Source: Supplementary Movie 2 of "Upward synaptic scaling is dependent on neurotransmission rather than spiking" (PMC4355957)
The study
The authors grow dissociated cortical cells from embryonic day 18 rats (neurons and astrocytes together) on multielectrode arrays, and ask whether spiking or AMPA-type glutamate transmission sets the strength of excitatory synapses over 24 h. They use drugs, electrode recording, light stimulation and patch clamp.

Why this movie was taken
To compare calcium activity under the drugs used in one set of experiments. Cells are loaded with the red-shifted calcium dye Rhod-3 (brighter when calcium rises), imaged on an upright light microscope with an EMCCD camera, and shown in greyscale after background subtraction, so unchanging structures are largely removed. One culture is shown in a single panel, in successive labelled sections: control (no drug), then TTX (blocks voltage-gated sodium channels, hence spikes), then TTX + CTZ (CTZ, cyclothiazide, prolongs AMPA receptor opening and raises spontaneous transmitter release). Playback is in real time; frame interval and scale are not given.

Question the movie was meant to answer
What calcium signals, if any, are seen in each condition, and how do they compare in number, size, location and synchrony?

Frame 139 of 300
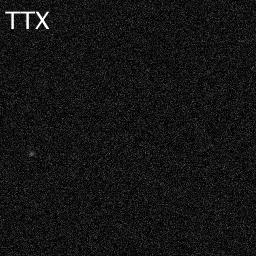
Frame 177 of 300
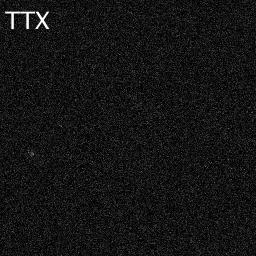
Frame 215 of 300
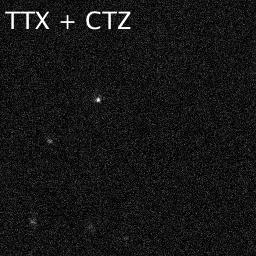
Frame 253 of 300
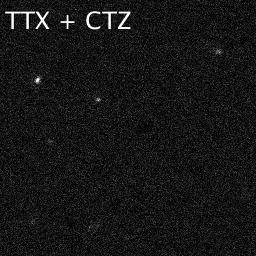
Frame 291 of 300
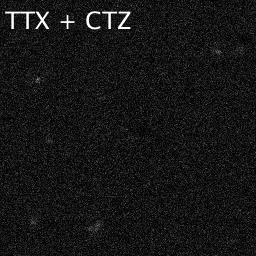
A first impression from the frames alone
Slow local calcium elevations that persist without spikes and look unlike miniature synaptic events. Seen: with sodium spikes blocked, single sites take roughly 15 to 40 frames to brighten and stay raised for tens of frames. The control burst rose in one to two frames, and most of its calcium had cleared by frame 68. Each site follows its own schedule, and the mesh between sites stays flat. Established: calcium from single-vesicle NMDA receptor entry normally rises in milliseconds and clears within about a second. Inference: these are probably store-release events in glia or small cells, or prolonged depolarization summing many inputs. They may therefore not report the AMPA transmission the drug comparison was designed to probe.

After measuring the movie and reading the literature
Slow local calcium spots persist without nerve spikes
When nerve spikes are blocked in this one culture, a few small fixed spots still brighten slowly and at separate times, and more do so with the drug CTZ; the authors report this themselves and already say the spots could be dendrites or glia.

No blocker, store-depletion or staining test exists for these events and none can be run from the movie, so their cause and cell type are untested. What can be said is descriptive and rests on one culture.

Blocking sodium spikes removes the network burst but not all calcium activity. One detector finds no site in the quiet control, two in TTX, and fifteen peaks at about twelve or thirteen places in TTX + CTZ. In 7 of 7 separate sites with the whole rise in view, brightening takes 14-34 frames, against 3 for the clipped control burst. Spots mostly hold position within a pixel, and time courses are mostly unrelated, though some pairs coincide. The observation is confirmed.

Several measurements narrow it. Decay depends on site and fit: zero-baseline constants run from 14 to 88 frames and usable free-baseline fits from 11 to 33, with a burst tail of 8.6. The faint edge site decays about as fast as the burst. At least four CTZ sites are bright when the excerpt starts. Some rises are partly abrupt.

The comparison with miniature events needs seconds, and these are not available. Burst decay suggests about 0.1 s per frame from Fig. 4e but 0.02-0.03 s from Supp. Fig. 9 (read by eye). At the short value, a rise of 14-34 frames (0.3-1 s) overlaps published miniature calcium transients, mean rise 0.38 s and decay 0.86 s. So slower rise than the burst is seen; 'unlike miniature synaptic events' is not established.

For cell type, sites sit on slightly darker points of the burst map (P about 0.012), but alignment is unproved, and distances from burst somata are no different from chance. I lean to glia or small cells (about 55%) over dendrites with summed input (about 35%). CTZ raises mEPSC frequency and charge without restoring spikes, so an AMPA link remains possible either way.

The paper already reports it. The text describes smaller asynchronous transients in TTX, more with CTZ (31 versus 93 regions, five cultures), away from bursting somata, 'in dendrites or in glia'; the legend says 'small slow'. Supp. Fig. 9 plots only burst ROIs. Slow TTX-resistant, store-dependent transients are known in striatal neurons and astrocytes. Only the frame-based kinetics are additional, so the score is low.

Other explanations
1. Local dendritic calcium from summed or prolonged synaptic input, with NMDA entry and store amplification (about 35%). For: more sites with CTZ, which raises mEPSC frequency (Fig. 8b, Supp. Fig. 8); partial abrupt rises and sustained levels; thread-like arms at two sites. Published miniature calcium transients (mean rise 0.38 s, decay 0.86 s) overlap our fast time estimate. Against: at the slow time estimate our events are several times longer; those published events were insensitive to AMPA blockers.
2. Injured, dying or TTX-resistant spiking cells (about 8%). For: compact, long. Against: electrode spiking is about 1% of pre-drug in TTX+CTZ (Supp. Fig. 10); injury is untested.
3. Artefact (about 2%). For: imperfect baseline, excerpted clips. Against: fixed positions, 0 detections in the quiet control with similar noise, separate time courses.

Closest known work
PMC4355957 (source, opened) is the nearest: same events, called small, slow, asynchronous, dendrites or glia, more with CTZ. Left over: only rise and decay in frames for one culture.
PMC3893197 (opened): TTX- and CNQX/AP5-resistant slow calcium oscillations in striatal neurons and astrocytes, store- and IP3-dependent, median about 18 s; differs in slice, length and no CTZ.
PMC4534843 (opened): miniature calcium transients in TTX in rat hippocampal cultures, NMDA- and store-dependent, AMPA-blocker insensitive; differs in being selected at synapses and faster unless our frame interval is short.
PMC5359673 (abstract only): AMPA-evoked calcium entry in olfactory bulb astrocytes in TTX.
PMC387267 (abstract only): spontaneous astrocyte calcium events, said to resemble those in vitro.

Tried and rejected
My own earlier claims of a uniform 33-39 frame decay and of no steps: dropped after the refit. Registering sections by noise maps: inconclusive. Fixing seconds from burst decay: Fig. 4e and Supp. Fig. 9 differ about fivefold. Avoidance of burst somata: not shown. Drift, duplicate frames and scaling as cause: rejected. Searches for CTZ-driven slow glial events in TTX: no direct match in titles and abstracts.

